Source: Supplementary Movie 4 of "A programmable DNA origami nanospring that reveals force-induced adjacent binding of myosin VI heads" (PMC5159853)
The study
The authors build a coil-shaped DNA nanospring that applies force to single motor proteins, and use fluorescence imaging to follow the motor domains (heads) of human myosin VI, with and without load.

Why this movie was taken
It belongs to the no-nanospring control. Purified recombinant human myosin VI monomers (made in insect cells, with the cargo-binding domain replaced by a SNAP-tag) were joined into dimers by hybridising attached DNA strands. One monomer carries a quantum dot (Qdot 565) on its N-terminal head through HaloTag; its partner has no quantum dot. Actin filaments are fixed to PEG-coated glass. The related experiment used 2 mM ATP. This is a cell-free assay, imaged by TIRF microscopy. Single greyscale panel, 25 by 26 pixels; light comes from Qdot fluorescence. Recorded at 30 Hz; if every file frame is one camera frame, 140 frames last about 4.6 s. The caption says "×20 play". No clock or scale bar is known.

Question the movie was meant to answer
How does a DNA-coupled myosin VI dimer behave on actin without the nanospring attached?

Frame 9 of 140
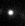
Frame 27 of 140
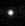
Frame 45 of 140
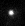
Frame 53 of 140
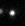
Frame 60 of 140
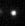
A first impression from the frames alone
One lasting move of about half a full step, followed by a full step from the shifted position. Seen: the head holds one site through frame 28. By frame 32 it is about half a full step farther on (notes place the jump at 28-29), and it stays there through frame 48. Full steps before and after are about twice as long, so the later sites are offset by half a step from the first two. Known: earlier Qdot work on myosin VI reports mostly large hand-over-hand steps mixed with short inchworm-like ones (PMC3601099). Inference: the rear head may have landed beside its partner instead of passing it, and the dimer then recovered to hand-over-hand walking without losing its track. An unloaded DNA-coupled dimer doing this would suggest that the two heads can adopt a close-together state without any opposing force. A Qdot swing caused by an unseen partner step is less favoured, because later full steps start from the shifted place, but it is not excluded.

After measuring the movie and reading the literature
A single half-length step by myosin VI
In one unloaded run of one myosin VI molecule, 1 of 6 steps of the labelled head is a real, lasting half-length step (about 35 nm instead of about 75 nm), but the paper already plots what is almost certainly this run with that step marked 36.7 nm.

The test that would settle the biology cannot be run here: the partner head is dark, so where the two heads sat is untested. What can be tested is the step itself, in one molecule and one movie.

Myosin VI is a two-headed motor that walks along actin. With one head labelled, hand-over-hand walking appears as jumps of about 75 nm. One of the six jumps in this run is about half that length. Fitting the spot in every frame gives a steady dwell from frame 9 to 28, a sharp 0.45 pixel move between 28 and 29, and a second dwell to frame 48. Scatter is about 0.05 pixel. Masking near-saturated pixels changes nothing, and mean brightness and width hold.

Some measurements are less tidy. A neighbouring quantum dot shows no lasting shift, but is too dim during frames 29-48 to exclude a brief one (0.19±0.18 pixel). The next full step comes in two parts, 0.93 then 0.32 pixel, followed by an oversized step, so later sites are not a clean half-step-shifted ladder. Both dwells contain weak backward shifts of 0.06-0.07 pixel that decide nothing.

The likeliest cause, at about 80%, is a short inchworm-like step into or out of a state with both heads close together. The nearest outside paper, PMC3601099, gives a small-step chance of 0.14 from the spread state and explains that an unseen partner step makes a large step appear to follow a small one. So the heads may have been adjacent after the short step, as the reader proposed, or before it. A swing of the quantum dot (about 9%) or a variable landing (about 10%) is not excluded.

The source paper already contains this. Figure 3d plots an unloaded run with steps of 78.8, 36.7, 78.1, 97.6, 78.9 and 70.7 nm. All six step sizes match this movie in order (r = 0.998, residuals within 3 nm). All six jump times match within 0.1 frame when read at 30 frames per second. The caption does not state the link, so it is an inference, but a strong one. Supplementary Fig. 5 pools unloaded runs and fits a separate 43.5 nm peak. Figure 4d shows a minority of close-together heads without load. The text calls short steps inchworm-like, and Fig. 5c lets either head leave the adjacent state. The observation is correct; its interpretation is plausible but unproven for this molecule; nothing is left as new.

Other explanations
1. Drift, tracking, saturation or splicing artefact: about 1%. Against: lasting position of the neighbour, masked and unmasked agreement, constant mean brightness and width, the authors' own trace. A drift limited to frames 29-48 is not excluded by the neighbour (0.19±0.18), but it would have to reverse exactly at the next step.
2. Qdot swing or lever tilt caused by an unseen partner step while the labelled head stays bound: about 9%. For: Qdot on a flexible tag, dark partner; the split fourth step shows the spot can shift by 0.32 px. Against: about 35 nm is large for a tag swing (established knowledge), and the next move starts from the shifted place. Not directly tested.
3. A variable-length hand-over-hand step without an adjacent state: about 10%. For: the split fourth step and 97.6 nm step show spread in this run. Against: the pooled unloaded histogram was fitted with a separate short peak. One label cannot exclude it.

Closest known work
PMC5159853 (opened; source): almost certainly the same run, with the same step labelled; same step class and explanation. It differs only in not discussing this event in words.
PMC3601099 (opened): nearest outside paper. One Qdot-labelled head of unloaded myosin VI, 10-500 µM ATP; small steps mixed with large, small-step probability 0.14 from the distant state, and an explicit note that single-head traces show a large step after a small one because the partner's step is unseen. Differs in construct and labelling. Nothing is left as new.
PMC13003488 (passages opened): step peaks -40, 32.5 and 61.2 nm in living cells.
Nishikawa et al. 2010 (Cell 142:879) and Ikezaki et al. 2012 (Small 8:3035) are cited as the origin; not opened.

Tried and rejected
- Lasting drift: rejected from bright neighbour windows. Stacking dim frames 29-48 was inconclusive (0.19±0.18 px).
- Saturation: masking changes the step by 0.005 px.
- Creep: slopes slightly backward.
- Random split: at most 0.06 px in the two long dwells.
- Hidden partner step as a small shift in the labelled spot: weak shifts in both dwells, not decisive after allowing for 5 tests.
- Repeat in Movies 3 and 5: tracking hops between spots; not usable.
- True pixel size: not found in the passages read; 73.1 nm/px comes only from matching Fig. 3d, so nm values are not independent of the figure.

